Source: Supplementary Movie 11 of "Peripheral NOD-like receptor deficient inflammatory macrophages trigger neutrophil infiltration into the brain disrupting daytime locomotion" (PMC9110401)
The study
The authors use zebrafish mutants, chiefly ones lacking the NOD-like receptor gene nlrc3l, to ask whether misregulated macrophages and missing microglia affect the brain and daytime swimming. Earlier work had shown that nlrc3l mutants have wrongly activated macrophages, body-wide inflammation and no microglia.

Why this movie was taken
It looks at neutrophils in and around the brain at an early stage, days before the swimming tests. It shows a living nlrc3l mutant at 2 days post-fertilization, with no wound or infection described. Green is lyz:GFP (neutrophils); red is nbt:dsRed (neurons); green over red can look yellow. The grey layer appears to be transmitted light (not stated). Single panel, 40x confocal: a maximum projection of 21 slices through 42 µm, described as a transverse view of the tectal midbrain, hindbrain and ventricle. One scan about every 30 s; the clock (minutes:seconds, top left) runs from 00:00 to 38:00. Scale bar 50 µm.

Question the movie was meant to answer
Where are neutrophils relative to the brain at this stage, and how does each behave over time?

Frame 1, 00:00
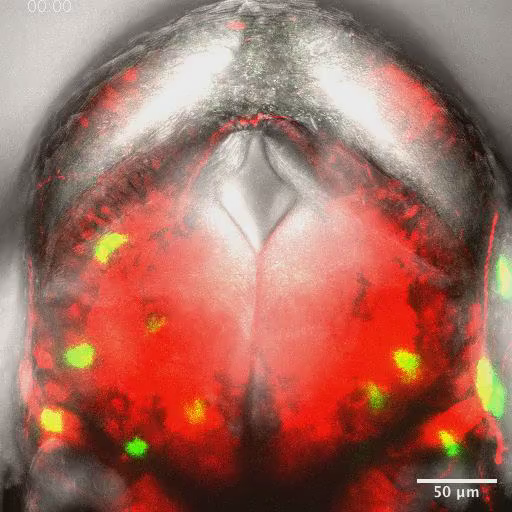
This is the brain of a living 2-day zebrafish nlrc3l mutant, with neurons marked by nbt:dsRed and neutrophils by lyz:GFP. Differentiated neurons fill the two halves of the brain below the diamond-shaped ventricle. The pale, weakly labelled tissue along the midline and ventricle is probably still largely progenitors.

In ordinary embryos, macrophages colonise the brain and become microglia. However, lyz-labelled cells have also been seen in the midbrain and hindbrain of lyz reporter embryos without this mutation, and that reporter marks some macrophages as well as probable neutrophils (PMC1877083). Presence alone is therefore not abnormal. In nlrc3l mutants, earlier work found wrongly activated macrophages, systemic inflammation and no microglia. The movie therefore asks where neutrophils lie without a wound or infection, and whether they settle, patrol or pass through.

About a dozen neutrophils are already present, on both sides. Several overlie neuron-rich tissue, others sit near its ventral and lateral margins, and three elongated cells lie along the outer edge of the head, beside a thin nbt-positive process that is probably a peripheral axon. Most of those over the brain are compact, without long protrusions. Overlap in a 42 µm projection cannot separate neutrophils inside the parenchyma from those above or below it, and yellow need not mean engulfed neurons. Dimmer cells may lie deeper. Motility cannot yet be judged.

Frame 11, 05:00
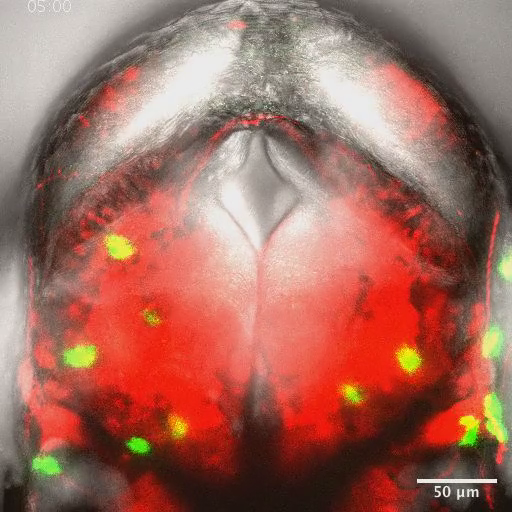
The neutrophils are alive and motile, but they behave differently by location, with no shared target. On the side with the larger ventrolateral neuronal cluster, probably a cranial ganglion (the ganglion side), two touching cells at the head's edge separate beside the nbt-positive process, one about 20 µm dorsally, the other ventrally. A neutrophil under the ganglion crawls about 14 µm toward its outer end. Across the midline, a cell leaves the matching cluster and travels nearly 30 µm in five minutes, about 6 µm/min, within the range of normal amoeboid crawling.

Over the brain, most bright neutrophils stay within about a cell length, changing shape as though probing in place, probably by actin-driven protrusion with little net traction. Two dimmer ones near the ventral margin shift about 15 µm; the medial one on the ganglion side moves toward the midline, stretches, then rounds up.

Other lyz:GFP bodies last only one scan: a two-part one in dorsolateral neuron-rich tissue on the ganglion side at 00:30, one below the medial neutrophil at 02:30, and one beside the ventral cell across the midline at 04:00. Cells may have crossed depth or passed through vessels.

No swarm forms, arguing against a strong local attractant. Entry into the parenchyma remains unproven.

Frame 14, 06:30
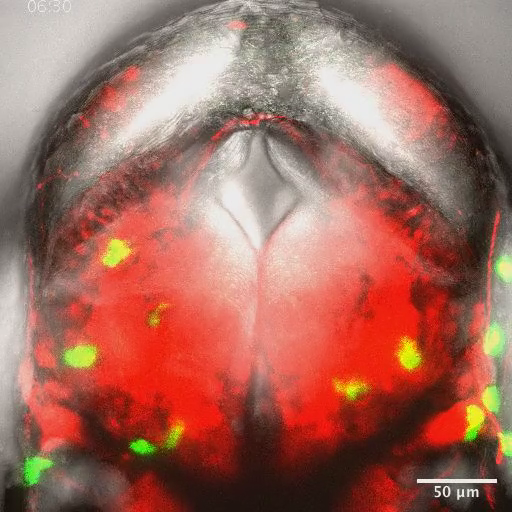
At least one neutrophil now seems to be carried by blood rather than crawling. A bright lyz:GFP body appears in the weakly nbt-positive zone beneath the brain at 05:30. A dimmer one lies about 45 µm dorsolaterally, near the ganglion, at 06:00, and none remains at 06:30. If this is one cell, it averages about 90 µm/min, too fast for crawling. Together with the faint trailing signal, that fits a leukocyte tumbling or rolling through a vessel and caught in different slices, and strengthens the vessel explanation for 02:30. Two separate cells remain possible, and no vessel is labelled.

The other neutrophils move by shape change. The medial one on the same side extends a protrusion toward the midline, then becomes multilobed with little net movement, as expected if protrusions form without a stable front. The neutrophil at the ganglion curves along its lateral edge, while at the head margin two touching neutrophils part. Contacts are therefore brief, still without swarming.

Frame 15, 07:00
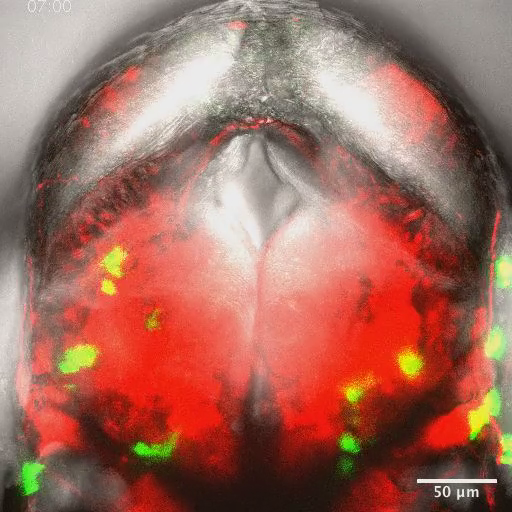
Another lyz:GFP body has probably passed through a vessel on the ganglion side, beneath the medial neutrophil. Within one scan, a bright body appears about 32 µm ventral to that cell, with dimmer signals above and below it in a near-vertical row. One cell caught at successive depths while blood carried it along a vertically running vessel would leave such a row, although several cells, or pieces of the medial neutrophil, are also possible.

The medial neutrophil itself gathers into a compact body with a dim trailing part, so its earlier lobes produced little travel. At the ganglion, the neutrophil stretches dorsolaterally until it meets or overlaps a margin cell, a new contact. Across the midline, the bright ventral neutrophil elongates toward its dimmer neighbour, and their signals now join.

More dorsally on that side, a small second body appears about 16 µm from a neutrophil that was single. It could be a lobe joined by a thin bridge, or another cell arriving from depth. These are pairwise contacts, not a swarm.

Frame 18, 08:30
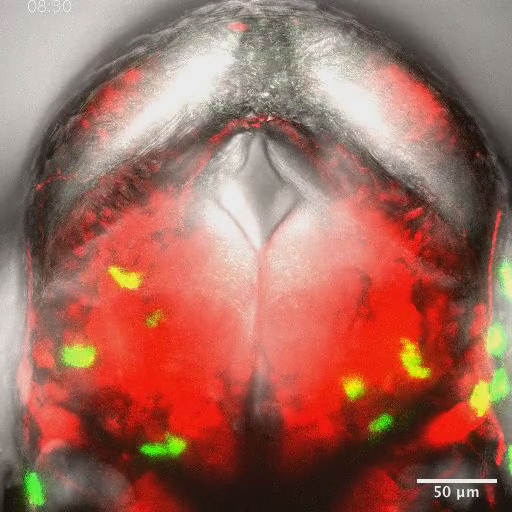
Blood flow probably carries lyz:GFP cells past neutrophils that stay put. The row beneath the medial neutrophil is gone by 07:30 while that cell persists, which makes shed pieces unlikely. At 08:00 a similar vertical row, spanning nearly 40 µm, appears beside the more lateral neutrophil. By 08:30 that neutrophil is a single elongated cell, with one lyz:GFP body about 18 µm below the row's former lowest member, beneath the brain. One cell could be tumbling ventrally through a vessel and caught in successive slices; several cells in file remain possible. Another brief body at 08:00, low on the opposite side, also lasts one scan.

On that opposite side, the dorsal neutrophil has absorbed the small nearby body, so it was probably a lobe; the cell now stretches ventromedially, apparently by crawling. The joined ventral pair remains together. At the ganglion, the neutrophil rounds up and its outline separates from that of the margin cell, which shifts dorsally: two cells in brief contact, without fusion or recruitment.

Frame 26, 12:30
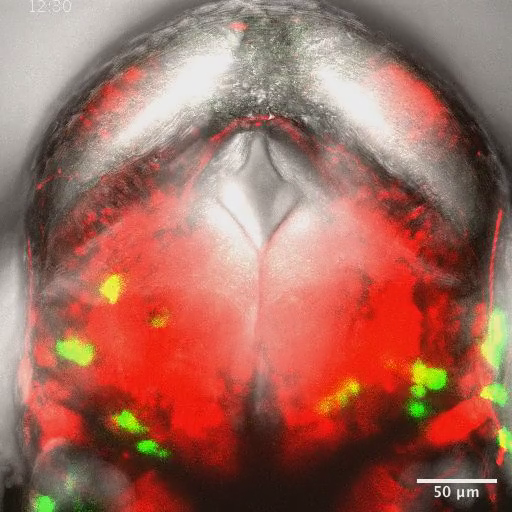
The neutrophils crawl by testing several directions, and few commit to one. The medial cell on the ganglion side extends dorsolaterally, then ventrally, then ventromedially, ending with a dim process while its body barely moves. Its lateral neighbour instead advances about 16 µm ventrolaterally, as expected once front and rear polarise. Faint signal dorsomedial to it is detached by 11:30, so it may be a deep cell, though a piece left by its rear is possible. Across the midline, the dorsal neutrophil withdraws its ventromedial extension and ends about 11 µm nearer the margin, so that extension was a probe rather than the start of sustained travel.

The joined ventral pair comes apart: one cell apparently slides past the other and travels about 30 µm dorsolaterally, near 8 µm/min. The ganglion cell stretches outward, and two margin cells close up. Contacts still form and dissolve without swarming.

The body beneath the brain was gone by 09:00. At 12:30 another near-vertical row appears beside the lateral neutrophil, about 15 µm from the line of the 08:00 row. This recurrence supports a fixed vessel there, although lobes of that neutrophil could contribute.

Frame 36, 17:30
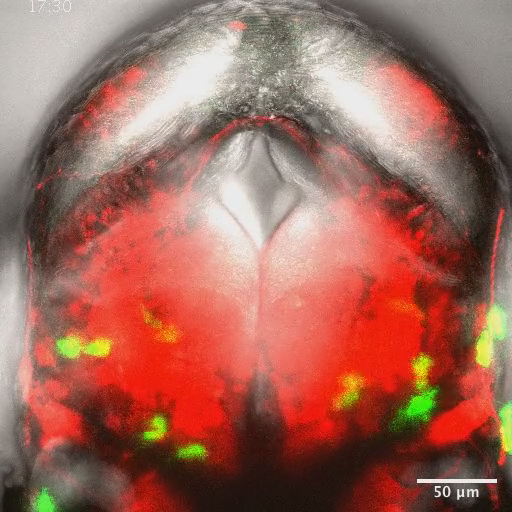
The neutrophils crawl more persistently now, each on its own course. The dorsal neutrophil opposite the ganglion now commits ventromedially, travelling about 29 µm by 15:00, near 11 µm/min. It dims as it reaches the weak cell there, so it may be moving deeper; the two cannot then be told apart. Its lateral neighbour draws out into two bodies, either lobes or overlapping cells coming apart. The former ventral pair moves toward the midline.

On the ganglion side, the lateral neutrophil rounds up, then elongates and crawls about 20 µm ventromedially. A faint detached body dorsal to it comes and goes, drifts up and down, and lies about 16 µm farther dorsally by 16:00 than at 13:30, suggesting a slow, deep cell rather than one in the blood.

Blood probably carries other cells through both sides. The 12:30 row is gone by 13:30. At 14:30 a two-part body appears beneath the brain, under the medial neutrophil near the 07:00 row, for one scan. At 17:00 a bright near-vertical row over 50 µm long descends beside the lateral cell across the midline, and is gone by 17:30, when two linked bodies occupy the upper path of the 12:30 row. Such speed excludes crawling. Parenchymal entry remains unproven.

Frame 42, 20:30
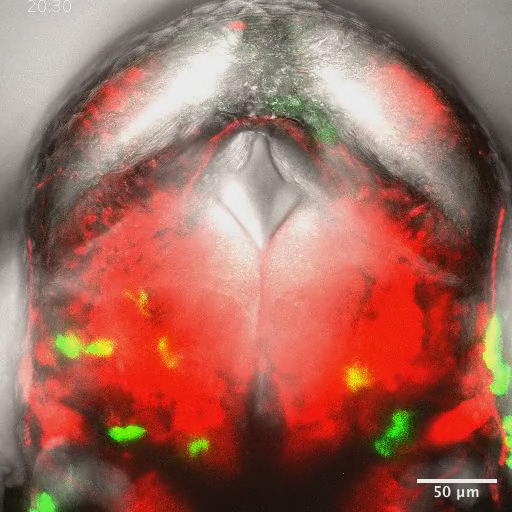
The neutrophils keep dispersing, while blood flow probably delivers others briefly to the field. Two linked lyz:GFP bodies appear at 20:00 about 35 µm ventral to the medial neutrophil on the ganglion side, nearly where the 07:00 row lay, and vanish by the next scan. This recurrence again suggests a fixed vessel, although none is labelled. The linked bodies above the lateral neutrophil are gone by 18:00, favouring passage over a trailing part of that cell, which crawls on ventromedially at about 7 µm/min. At 20:30 diffuse lyz:GFP signal appears at the brain roof near the midline, perhaps cells in a dorsal vessel or entering from the skin; one scan cannot decide.

The deep dorsal body is last seen at 18:00, so it probably left the imaged depth. Across the midline, the two dim neutrophils that had merged now separate to nearly 40 µm, confirming two motile cells. The ventral pair also diverges, the lateral cell reversing away from the midline, which weakens the idea of shared guidance.

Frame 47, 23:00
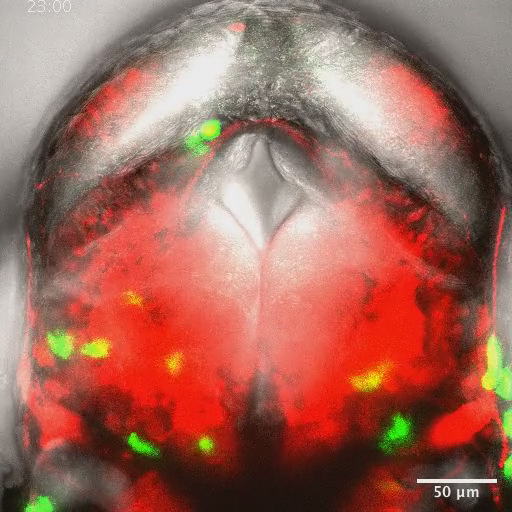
Blood probably brings lyz:GFP cells to the brain roof too. The diffuse signal there is gone by 21:00, so cells did not settle after entering from the skin. At 23:00 a bright, two-part lyz:GFP body appears within one scan on the other side of the roof, beside the nbt-positive fibres over the ventricle. The two sites lie about 35 µm to either side of the midline, near the tectum-hindbrain fold, as paired vessels would. Veins around the brain, including the middle cerebral vein, are present by 2 days in zebrafish (PMC8918806), but no vessel is labelled here and crawling in from outside the imaged depth remains possible. Another body, about 25 µm ventromedial to the lateral neutrophil on the ganglion side, lasts only the 22:00 scan.

That lateral neutrophil pulls in its ventromedial part and compacts, ending its advance. The medial one spreads lobes, then stretches dorsolaterally with under 10 µm of travel. Across the midline, the lateral cell of the former ventral pair turns back toward the midline, advancing about 12 µm, while its partner rounds up. Such reversals suggest local searching rather than steady guidance; no neutrophils gather.

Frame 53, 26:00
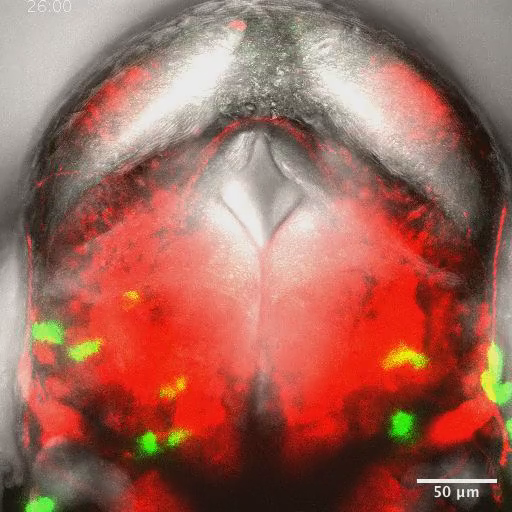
The medial neutrophil on the ganglion side now turns probing into travel. It stretches dorsolaterally, narrows into two lobes at 24:00, then draws its rear forward and ends about 24 µm away as a curved cell, averaging about 8 µm/min. This fits a front finally winning and the rear contracting. Its lateral neighbour does the reverse, withdrawing its faint ventromedial part and rounding up.

Blood probably still delivers lyz:GFP cells. The roof body is gone by 23:30, too abruptly for crawling unless it left the imaged depth. A bright body beside the dim dorsal cell across the midline lasts only the 23:30 scan. At 24:30 a lower branch of the medial neutrophil and a separate body just beneath it both appear for one scan; this could be a cell passing behind it in blood, or lobes quickly retracted.

Across the midline, the ventral partner reverses laterally, closing the pair's gap from nearly 40 to about 18 µm. A dim cell above moves 16 µm ventrally, while two lateral cells head toward the margin. With courses this divergent, one close pair is not a swarm.

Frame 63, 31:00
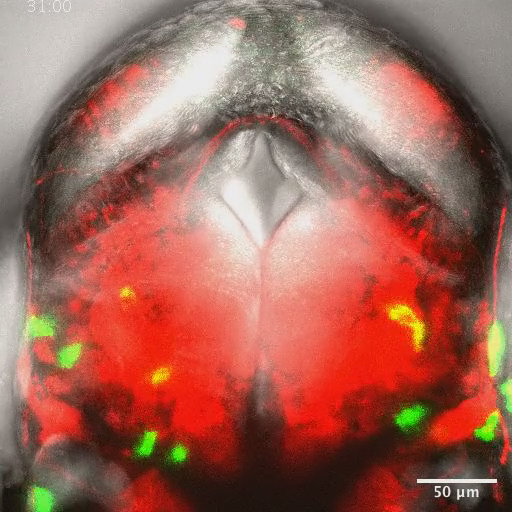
The formerly medial neutrophil on the ganglion side redirects its crawl dorsally, showing how its body follows a winning front. It draws in its medial arm and bunches up ventrolaterally by 28:30. By 29:30 it has sent a long process dorsally from a bright rear, and by 31:00 most of its bulk lies in the new front with only a short tail, about 23 µm of travel. It runs beside an nbt-poor cleft, possibly a path of low resistance, but the projection cannot show whether it is inside the brain.

Blood probably delivers cells on both sides. A two-part body beside the lateral neutrophil at 26:30 gives way at 27:00 to a scattered row farther ventromedially. At 28:00 a row about 30 µm long appears across the midline, on the line of the 17:00 row, with a compact body near the ventral midline. At 30:30 a row about 40 µm long links the dorsal crawler to the lateral neutrophil, close to the 17:30 site. All are gone by the next scan.

At the margin, one neutrophil crawls almost 30 µm ventrally to the ganglion's outer end. A faint body over the ganglion shifts about 9 µm medially from 29:00 to 30:00, so it is probably a slow, deep cell. Across the midline, neutrophils shift about 10 µm or less overall, and the ventral pair recruits no others.

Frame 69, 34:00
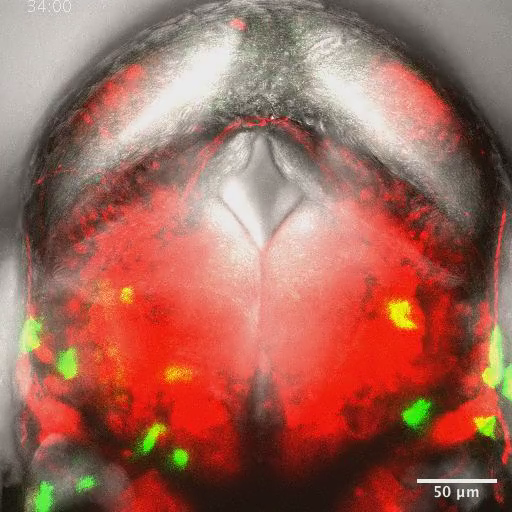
Dorsal travel stalls in the formerly medial neutrophil on the ganglion side: its front broadens and sends out short lobes, while its ventrolateral tail is drawn in, leaving a compact cell by 34:00. Rear contraction has probably continued without a new dominant front, so the nbt-poor cleft evidently does not keep it moving.

Blood probably still brings lyz:GFP cells through. A small body about 25 µm medial to the lateral neutrophil lasts only the 33:30 scan. At 34:00, across the midline, faint patchy signal forms a near-vertical band about 75 µm long through lateral neuron-rich tissue, and another body appears ventrolaterally. The band follows the line of the 17:00 and 28:00 rows, which favours a cell moving along a fixed vessel, but a single scan cannot exclude deep crawling cells.

On that side, the dim middle neutrophil elongates and shifts about 11 µm toward the midline, while a margin cell moves outward. At the opposite margin, one neutrophil bulges inward. Still, no shared target emerges.

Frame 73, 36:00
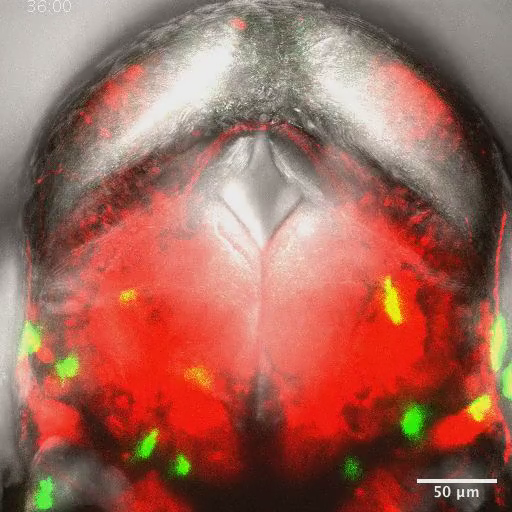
The formerly medial neutrophil on the ganglion side tries a new front after its stall. It narrows from a lobed body into a spindle by 34:30, then by 36:00 pushes a thin tip about 14 µm dorsally of its position at 34:00, while its rear advances only 2–3 µm. It is stretching more than travelling, beside the nbt-poor cleft.

Blood probably explains several brief lyz:GFP bodies. The band and ventrolateral body opposite are gone by 34:30, which favours passage over slow, deep crawling; a dim body at 35:30 lies on the band's line, just below it. At 35:00 fragments appear around the lateral neutrophil, reaching about 20 µm medially and dorsally, near the 30:30 row, and vanish by the next scan while that cell persists; rapidly withdrawn lobes are less likely. Another dim body lies about 48 µm ventromedial to it at 36:00, where the row beneath the brain stood at 27:00.

At the ganglion's outer end, a neutrophil crawls about 12 µm dorsomedially over the neurons, extending and then compacting. The margin bulge is gone by 35:00. Across the midline, the dim middle neutrophil gains another 12 µm medially. No swarm forms.

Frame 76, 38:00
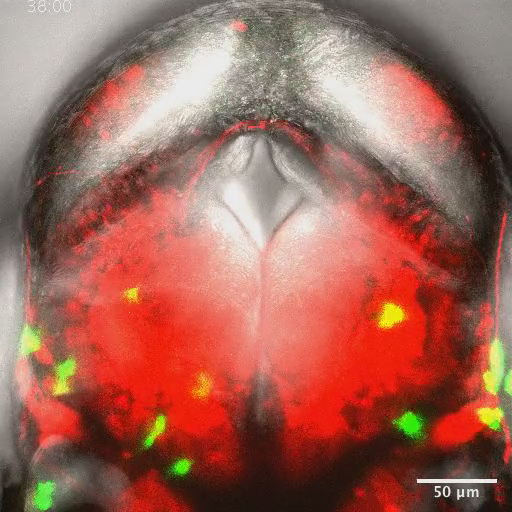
The formerly medial neutrophil on the ganglion side fails to keep its new front. Its dorsal tip withdraws about 16 µm while the rear barely moves, leaving a compact cell by 38:00, so the extension was another probe. The rear probably acted as the anchor, pulling the extension back. Its lateral neighbour puts out a short medial lobe without travelling.

At the ganglion's outer end, the neutrophil reverses about 9 µm ventrolaterally, while a margin cell slides some 14 µm ventrally beside the nbt-positive process. A new body against that cell may be a lobe or a cell previously hidden.

The dim ventral body is gone by 36:30, when another appears for one scan about 28 µm dorsal to the opposite ventral pair; transit in blood remains likely. On that side, a lateral cell stretches ventrally.

To the end, neutrophils mix local probing, short crawls and probable transit, without swarming; parenchymal entry remains unproven.

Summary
Neutrophils around this nlrc3l mutant brain move separately, without a visible common target. About a dozen are present at 00:00 and at 38:00, though not necessarily the same cells. Many probe in place, probably with competing actin-driven protrusions; when one front wins, the rear follows and the cell crawls at roughly 6–11 µm/min.

The medial neutrophil on the ganglion side shows this cycle: little net travel until 23:00, about 24 µm by 26:00, dorsal travel by 31:00, a stall at 34:00, a new extension at 36:00 and its withdrawal by 38:00. Across the midline, the dorsal neutrophil travels about 29 µm by 15:00, and a ventral pair separates and regroups.

More than twenty other lyz:GFP appearances last one or two scans, from 00:30 to 36:30: beneath the brain (05:30, 07:00, 14:30, 20:00, 27:00), through lateral neuron-rich tissue on both sides (08:00, 12:30, 17:00, 17:30, 28:00, 30:30, 34:00) and at its roof (20:30, 23:00). Most are probably carried by blood. Contacts form and dissolve, and no swarm develops.

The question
The movie answers this partly. It clearly shows neutrophils at the head margin, around the probable ganglion, along the ventrolateral brain border and overlying neuron-rich tissue (00:00, 20:30, 38:00). None settles at the ventricle. Individual behaviour is fairly clear for bright, persistent cells: probing, reversals and short crawls (12:30–17:30, 23:00–38:00). Brief bodies, such as the rows at 07:00 and 17:00, probably represent transit, but their identity cannot be followed.

The maximum projection cannot show whether overlapping neutrophils are inside the parenchyma, in vessels or outside the brain. With one mutant and no wild-type sibling of this age, the movie cannot show whether this behaviour is abnormal. In the paper's 5-day movies, a heterozygous sibling shows almost no lyz:GFP cells over the midbrain and hindbrain while a mutant shows about ten or more, but that is three days later. At around 2 days, lyz reporter embryos without this mutation can have labelled cells in the brain, and that reporter also marks some macrophages (PMC1877083).

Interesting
1. Brief lyz:GFP bodies recur at the same sites. Beneath the medial neutrophil's starting place they return several times within about 10 µm of one line (05:30, 07:00, 14:30, 20:00, 27:00, 36:00). Lateral rows appear roughly 90–100 µm from the midline on both sides (ganglion side 12:30, 17:30, 30:30; opposite 17:00, 28:00, 34:00). Paired, fixed vessels would explain this; I am fairly confident. A kdrl vessel reporter with faster, depth-resolved imaging would test it, as would briefly stopping the heart.

2. One neutrophil travels beside an nbt-poor cleft, yet stalls and retracts there (29:30–38:00). The cleft may ease movement without sustaining polarity. The repeated front switching is clear, but the cleft's role is a guess. F-actin or PI3K-product reporters in neutrophils, with membrane-labelled brain tissue, would test both.

3. Persistent neutrophils stay lateral or ventral, away from the weakly nbt-positive ventricular tissue. This could reflect access routes, tissue packing or missing attractants. I am confident of the pattern in this projection, but not of its cause or generality. Depth-resolved maps in several mutants and wild-type siblings, with vessel and meningeal markers, would test it.

